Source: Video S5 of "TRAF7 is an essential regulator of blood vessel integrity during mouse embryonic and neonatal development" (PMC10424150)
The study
The authors delete Traf7, which encodes a signalling adaptor protein, in the whole mouse embryo or only in endothelial cells, and examine embryos at set stages of gestation.

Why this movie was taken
It is part of the basic description of global knockout embryos (Traf7GLOko) at embryonic day 9.5, next to wild-type embryos of the same age. One whole embryo, out of the yolk sac, is seen from the side on a dark background. There is no stain or fluorescent marker: colours are those of the tissue under ordinary light. The paper's whole-embryo images were taken with an AmScope microscope and digital camera. Single panel; no clock or scale bar is printed, and the frame interval is not stated.

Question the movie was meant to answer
Is this embryo alive at this stage, judged by whether any heart activity can be seen?

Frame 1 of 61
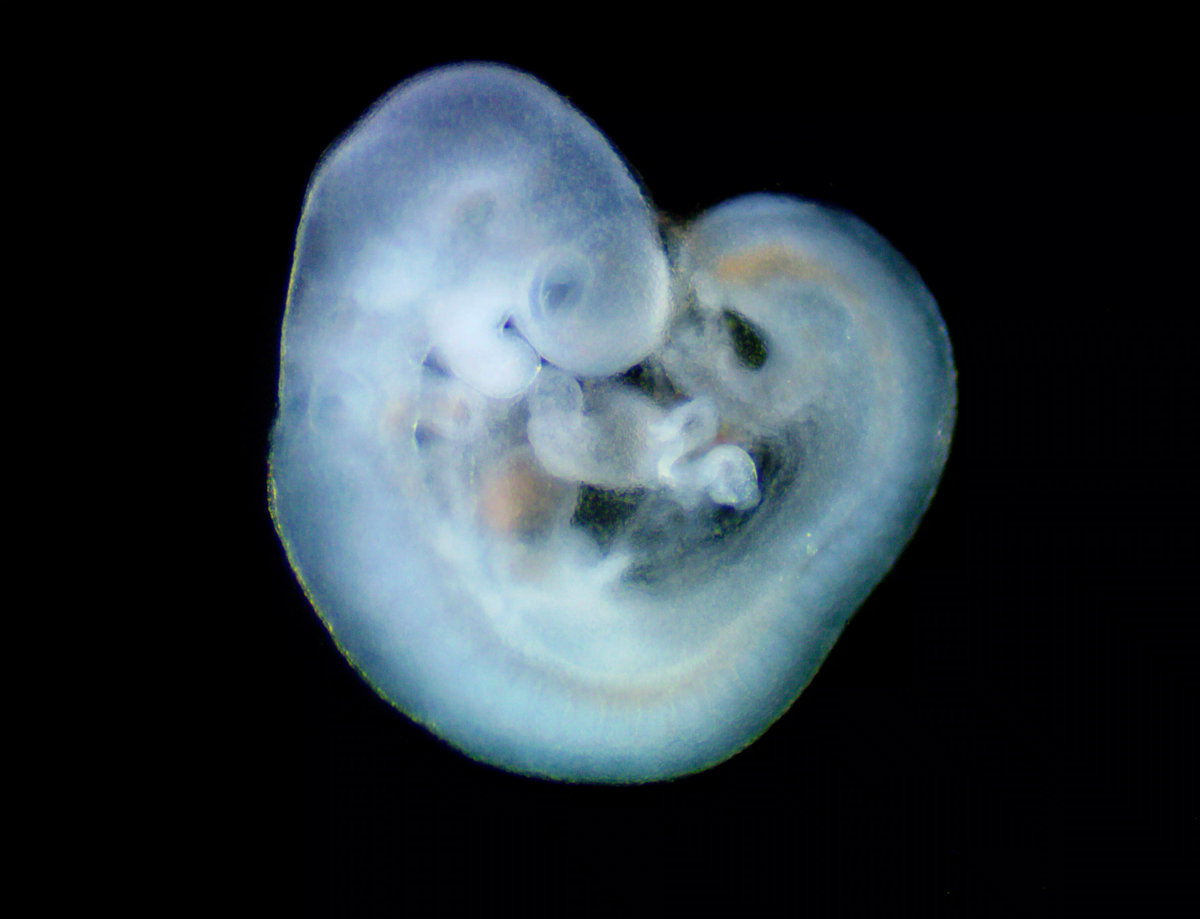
This mouse embryo, probably a global Traf7 knockout, has reached the stage when survival depends on its own circulation. Around E9.5 the heart is a looped tube: pacemaker-like cells at the venous end start each beat, and contraction sweeps through atrium and ventricle to the outflow tract. This drives haemoglobin-bearing primitive erythrocytes through the aortae, yolk sac and early placental vessels. In other work TRAF7 binds the kinase MEKK3, which acts in endothelial and cardiac development. Here the test is simpler: does the heart still contract?

The embryo has completed turning and built its basic body plan, with brain vesicles, optic cup, pharyngeal arches, somites and a tail curled up to the forehead. The outflow tract and pale ventricle bulge below the arches. Blood tints a patch behind the ventricle, probably the atrium or sinus venosus, and streaks along the trunk and tail, probably the dorsal aorta or nearby veins. Folded tissue beside the heart is probably torn extraembryonic membrane or vessel.

Smooth outlines and translucent tissue argue against advanced decay, but one frame cannot establish life. Patchy blood could reflect weak flow or drainage through vessels cut at dissection, and cooling can also slow a living heart.

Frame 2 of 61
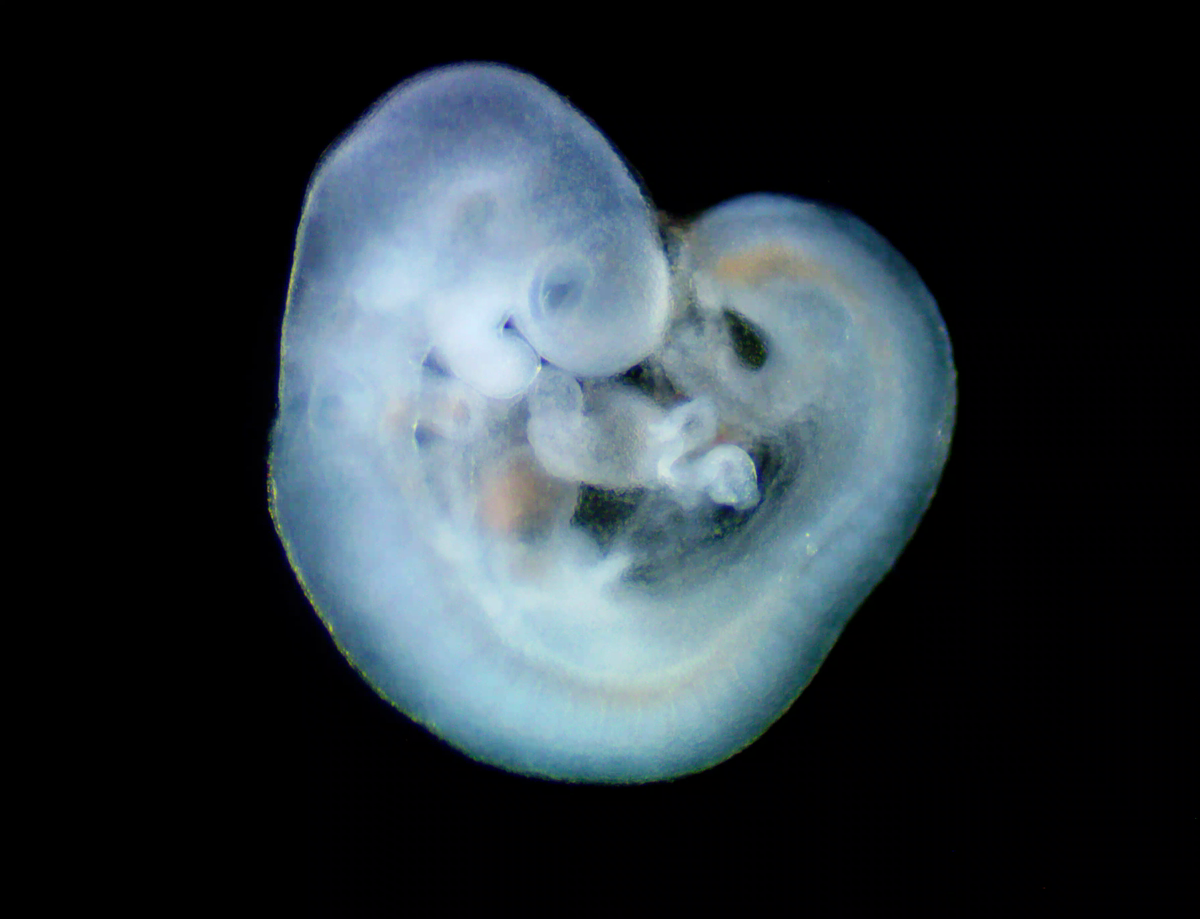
The heart shows no contraction over this single step. The ventricle and outflow tract keep the same outline, and the blood behind the ventricle, probably in the atrium or sinus venosus, neither empties nor shifts. The blood in the tail and along the trunk also stays where it was, so no pulse of erythrocytes can be seen moving through the vessels.

This does not yet mean the heart has stopped. In other work, warm mouse hearts at about this stage beat roughly two times a second, and they slow markedly as they cool. Between beats the myocardium relaxes while the pacemaker-like cells depolarise toward the next action potential, so two neighbouring frames could both fall in that pause, especially as the frame interval is unknown. A still heart would have to persist through many more frames to count as evidence for arrest.

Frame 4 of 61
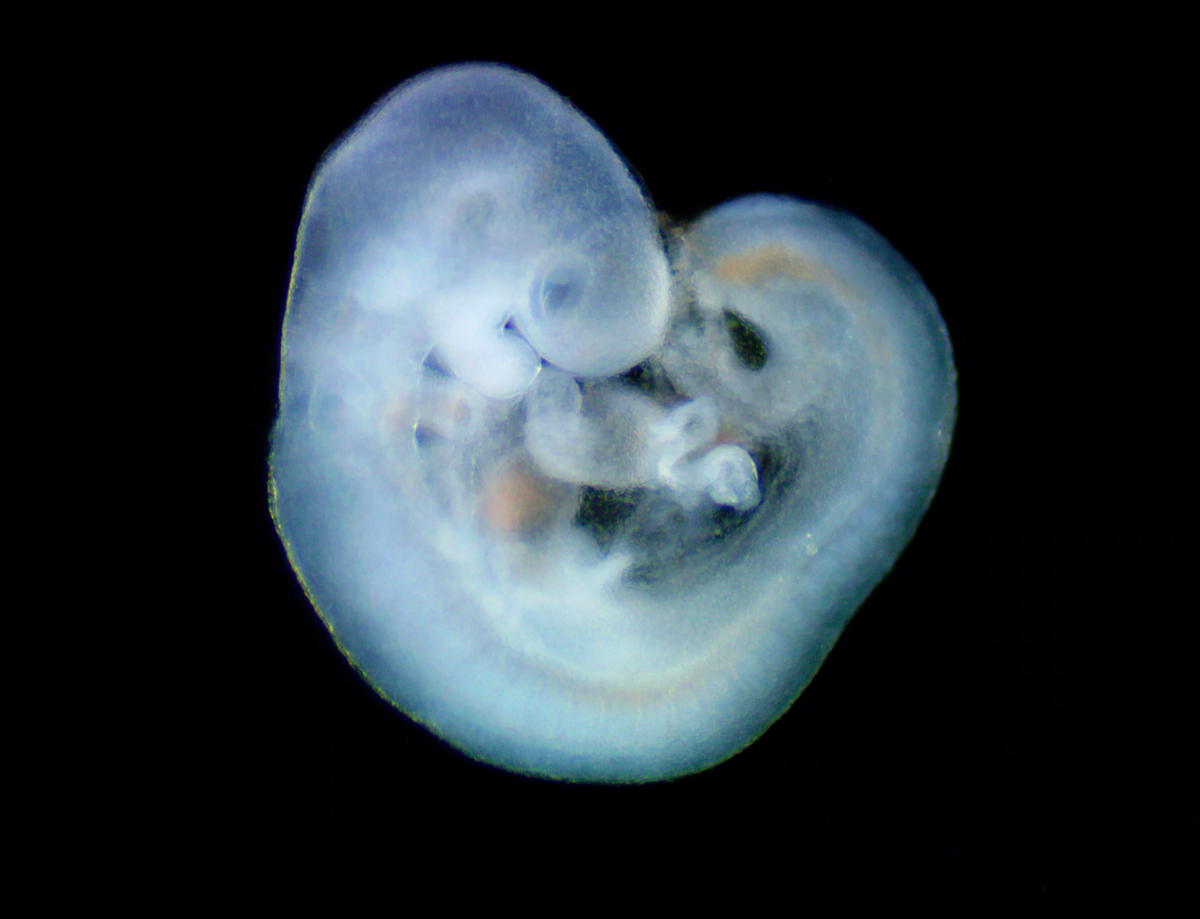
The heart probably starts a beat here, so the stillness seen so far looks more like a pause between beats than arrest. Between frames 3 and 4, the blood behind the ventricle draws into a smaller, rounder and more sharply defined patch, while the nearby ventricular wall bulges slightly outward and its border with the outflow tract softens. The eye and jaw arch barely move, and the tail shifts slightly the opposite way to the ventricular wall, so simple drift of the whole embryo does not explain the change.

The likely cause is the atrium contracting and pushing blood into a relaxed ventricle. At this stage calcium released in cardiomyocytes activates their sarcomeres, and gap junctions pass excitation from the venous end toward the ventricle. The tail's small shift could be recoil from this. Passive rocking or a focus change remains possible until the heart returns to its earlier shape and repeats the movement. No blood is yet seen advancing along the trunk vessels, so effective circulation is not shown.

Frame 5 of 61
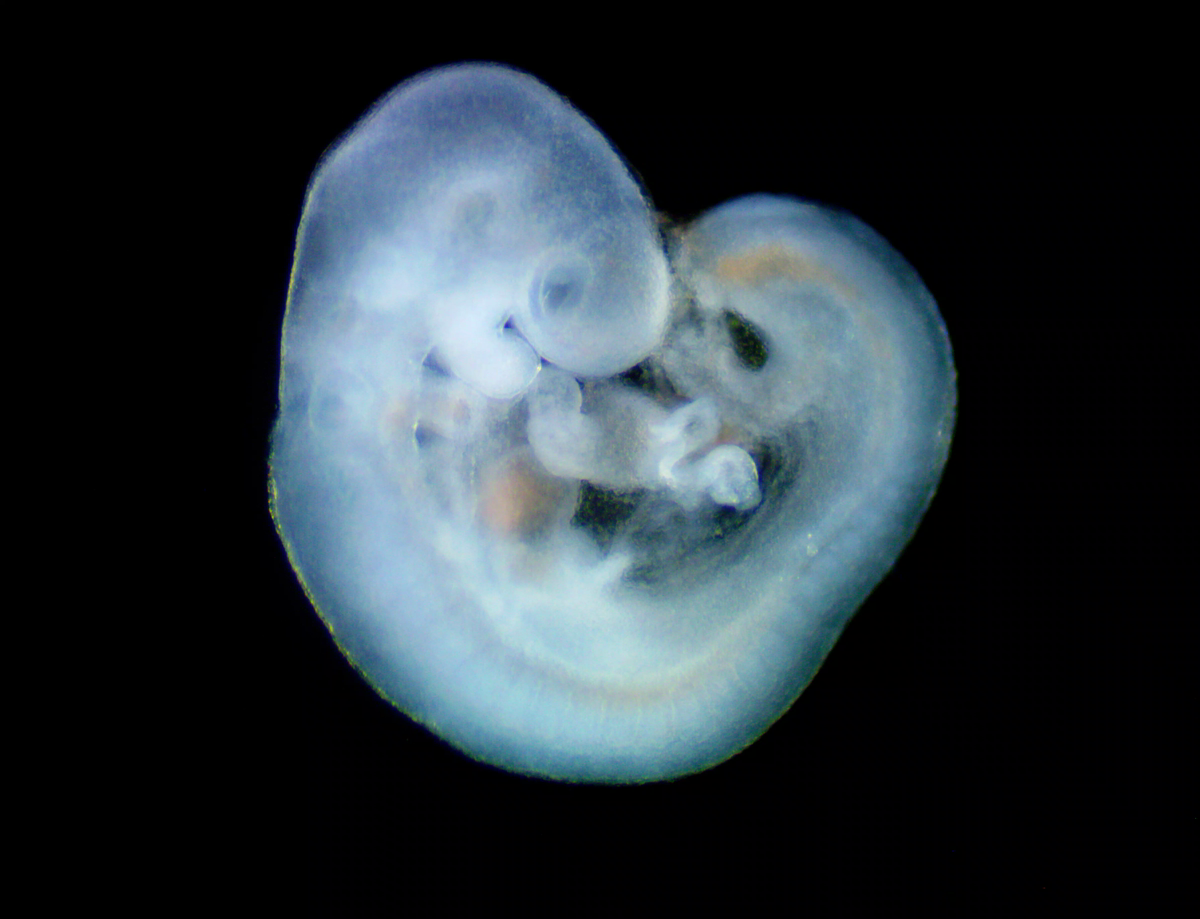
The ventricle now draws inward, probably as its own contraction following the atrium's. Its lower wall, which had not moved in the previous frame, pulls in and widens the dark gap below it, while the wall nearer the blood-filled chamber returns from its bulge and the crease between ventricle and outflow tract sharpens again. The blood patch begins to spread back away from the ventricle and loses its compact outline, as expected if the atrium is relaxing and refilling. The eye, jaw arch and trunk hardly move, so this local sequence weakens the rocking or focus explanation left open earlier.

Atrium first and ventricle next is the order expected of conducted excitation. In other work, slow conduction through the atrioventricular canal at this stage delays ventricular activation, and endocardial cushions there limit backflow. The heart muscle therefore appears alive and excitable, although a repeat beat would confirm it. The trunk streak shows no advance. The trailing edge of the denser tail blood may have crept slightly toward the tail tip, but one step is too short to call it flow.

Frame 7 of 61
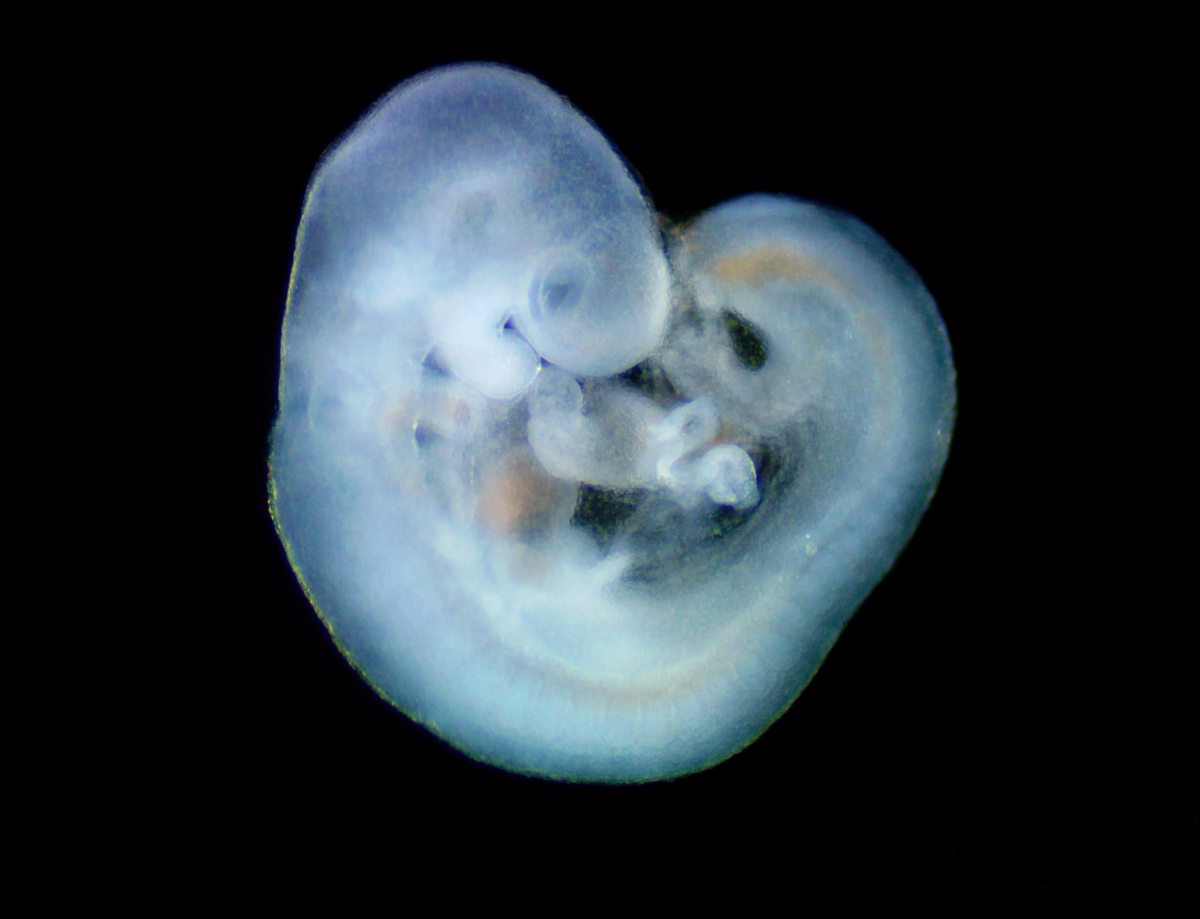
The ventricle now relaxes and probably refills. Its lower wall swells back toward the dark gap, its surface becomes smoother and rounder, and the crease with the outflow tract softens. Most of this happens promptly, then the shape nearly holds, while the eye and jaw arch stay in place. This favours active contraction over a simple return to rest for the earlier inward movement, because the wall has now moved outward again.

As cardiomyocytes pump calcium back into stores and out of the cell, their sarcomeres release tension and the wall can yield to incoming blood. In other work at this stage, the elastic cardiac jelly beneath the myocardium is thought to help the tube work as a pump. The blood behind the ventricle remains broad rather than drawing into a compact patch, so a second atrial contraction is not evident. The trunk streak shows no advance, but the trailing edge of the denser blood in the tail keeps creeping toward the tail tip, by about half a percent of the embryo's length per frame and independently of the tail tissue. Some blood is therefore moving, although this smooth creep is not yet tied to the heart.

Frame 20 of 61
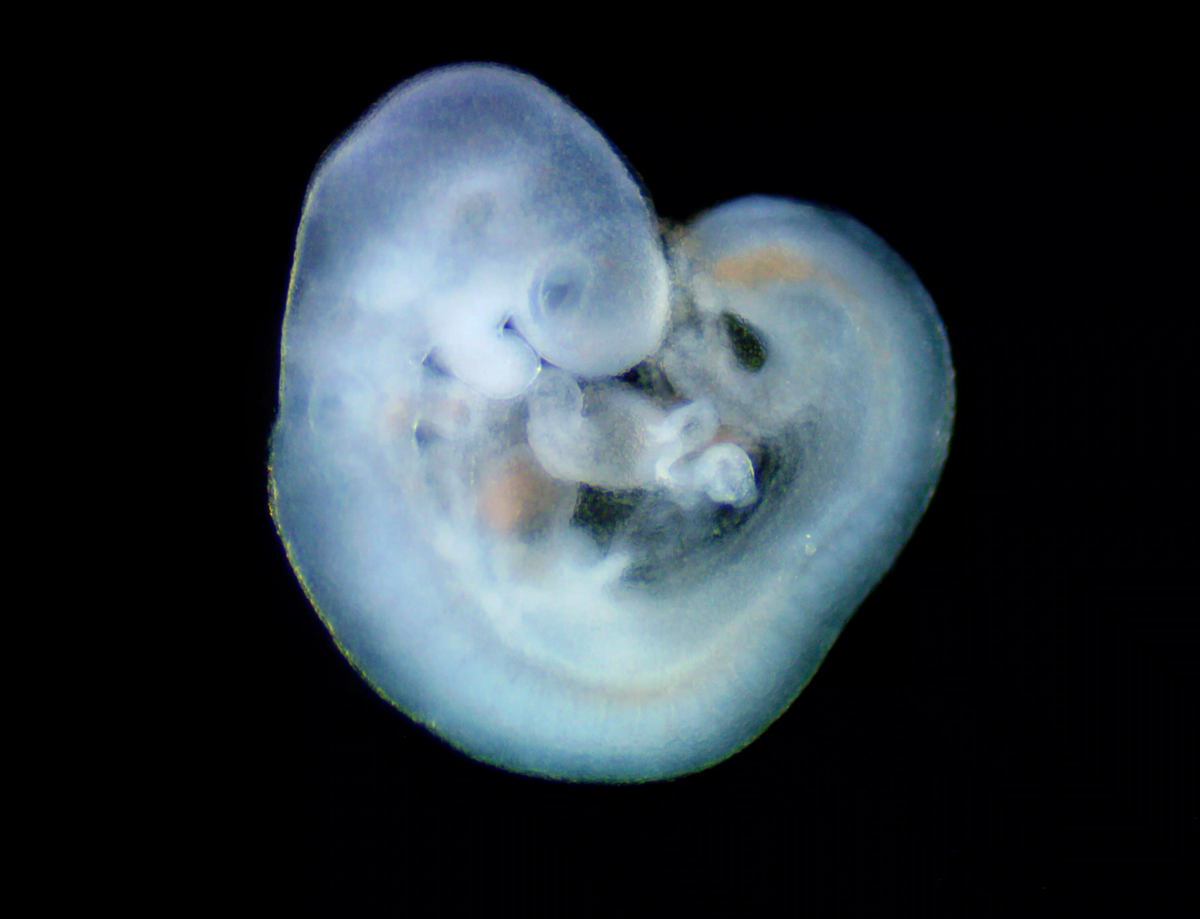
The heart beats twice more in this interval, which turns the first small cycle into a rhythm. At frame 10 and again at frame 16 the blood behind the ventricle draws toward the ventricle and the neighbouring ventricular wall bulges out; one frame later, at 11 and 17, the lower ventricular wall pulls in. Each beat then relaxes, and the heart rests for about four frames, as it is doing now. Counting from the beat at frame 4, the spacing is six frames each time, as expected of pacemaker-like cells firing regularly at the venous end. The repeated atrium-then-ventricle order supports conducted excitation, although at this sampling the delay is known only to about one frame. The excursions are small, a few percent of the ventricle's width.

Blood also moves in the tail. The trailing edge of the denser column advances toward the tail tip by about one twentieth of the embryo's length, far more than the tail itself shifts, so the shortening of the streak's far end is real movement of erythrocytes. If the vessel is the dorsal aorta, this is the forward direction. The advance is smooth rather than stepped with the beats, so drainage through vessels cut at dissection could equally cause it. The trunk streak stays in place.

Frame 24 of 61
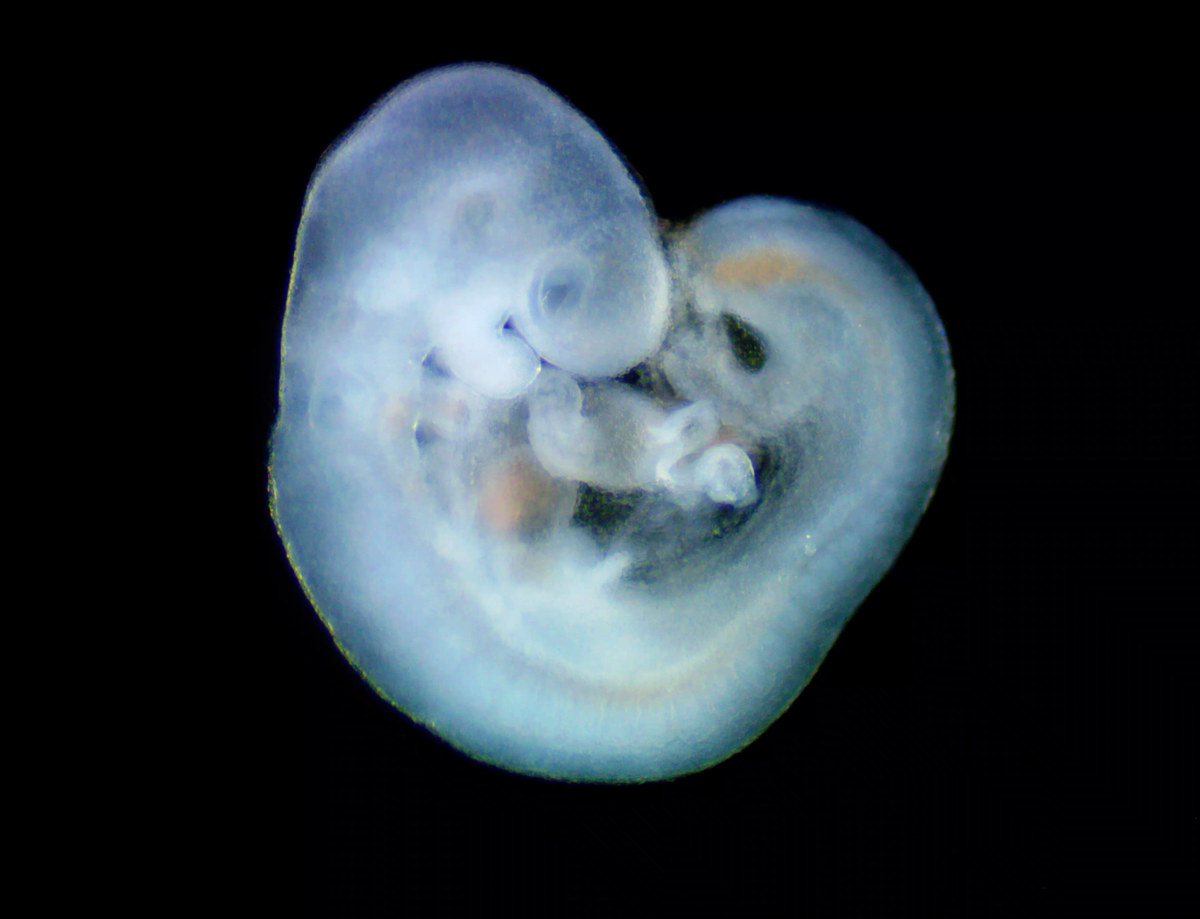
The heart repeats its beat on schedule, six frames after the last. At frame 22 the blood behind the ventricle gathers toward the ventricle and the nearby ventricular wall fills out; at frame 23 the lower ventricular wall pulls in; by now the patch has broadened again and the ventricle is almost back to its resting shape. The eye and jaw arch stay in place, so rocking of the embryo is a poor explanation. This is the fourth beat in the same order. The outward bulge looks smaller than in the previous two beats, probably because its peak falls between frames, since the inward pull of the lower wall is about as strong as in the first beat.

The regular return to the same configuration shows that pacemaker activity and contraction continue without failing. The chamber behind the ventricle holds about as much blood as before, which fits an atrium that empties only partly with each small stroke and refills. In other work, blood in the mouse heart tube near this stage flows back as well as forward in each cycle, with a net forward output [PMC7712379]. In the tail the blood column creeps a little further toward the tip; the trunk streak does not visibly move.

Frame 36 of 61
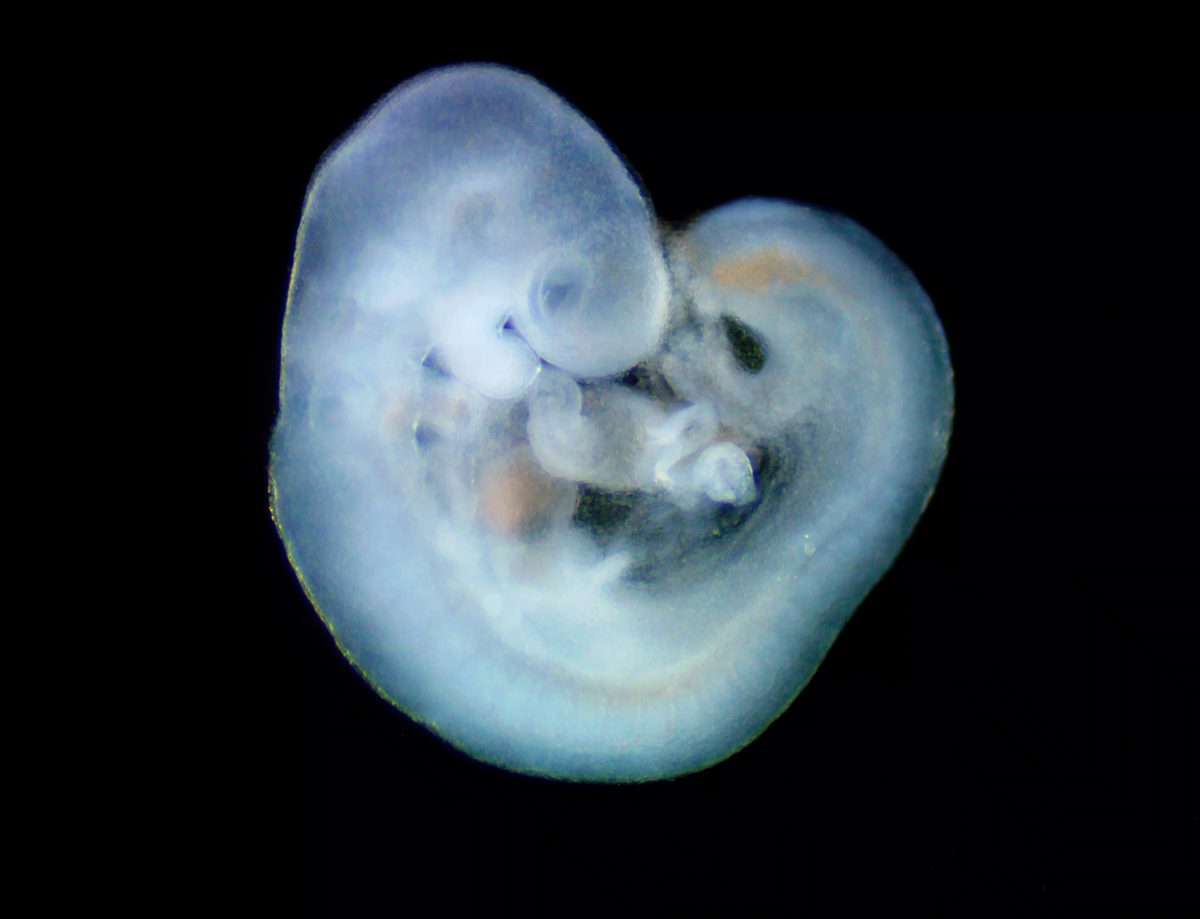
The heart keeps the same rhythm, with two more beats and no sign of progressive failure. The blood-filled chamber and the adjoining ventricular wall move first, from frame 28 and from frame 34, and the lower ventricular wall pulls in at 29 and 35. The heart has just relaxed from the second of these, so its outline is nearly that of the start of the interval. Muscle that returns fully to its resting shape between evenly spaced beats is cycling calcium normally enough to contract and relax every time. The second beat is caught less cleanly at its onset, which fits sampling between its phases better than a dropped beat, because the next step of the sequence arrives on time.

The tail now shows that it moves with the heart as well: it is nudged inward at each beat and nearly holds its place between beats, as soft tissue would if each contraction jolted it. Separately from this, the blood in the tail has advanced a further few percent of the embryo's length toward the tip, still without beat-timed steps. Some blood is therefore moving, but whether the heart drives it or it drains through opened vessels cannot be told. The trunk streak is unchanged.

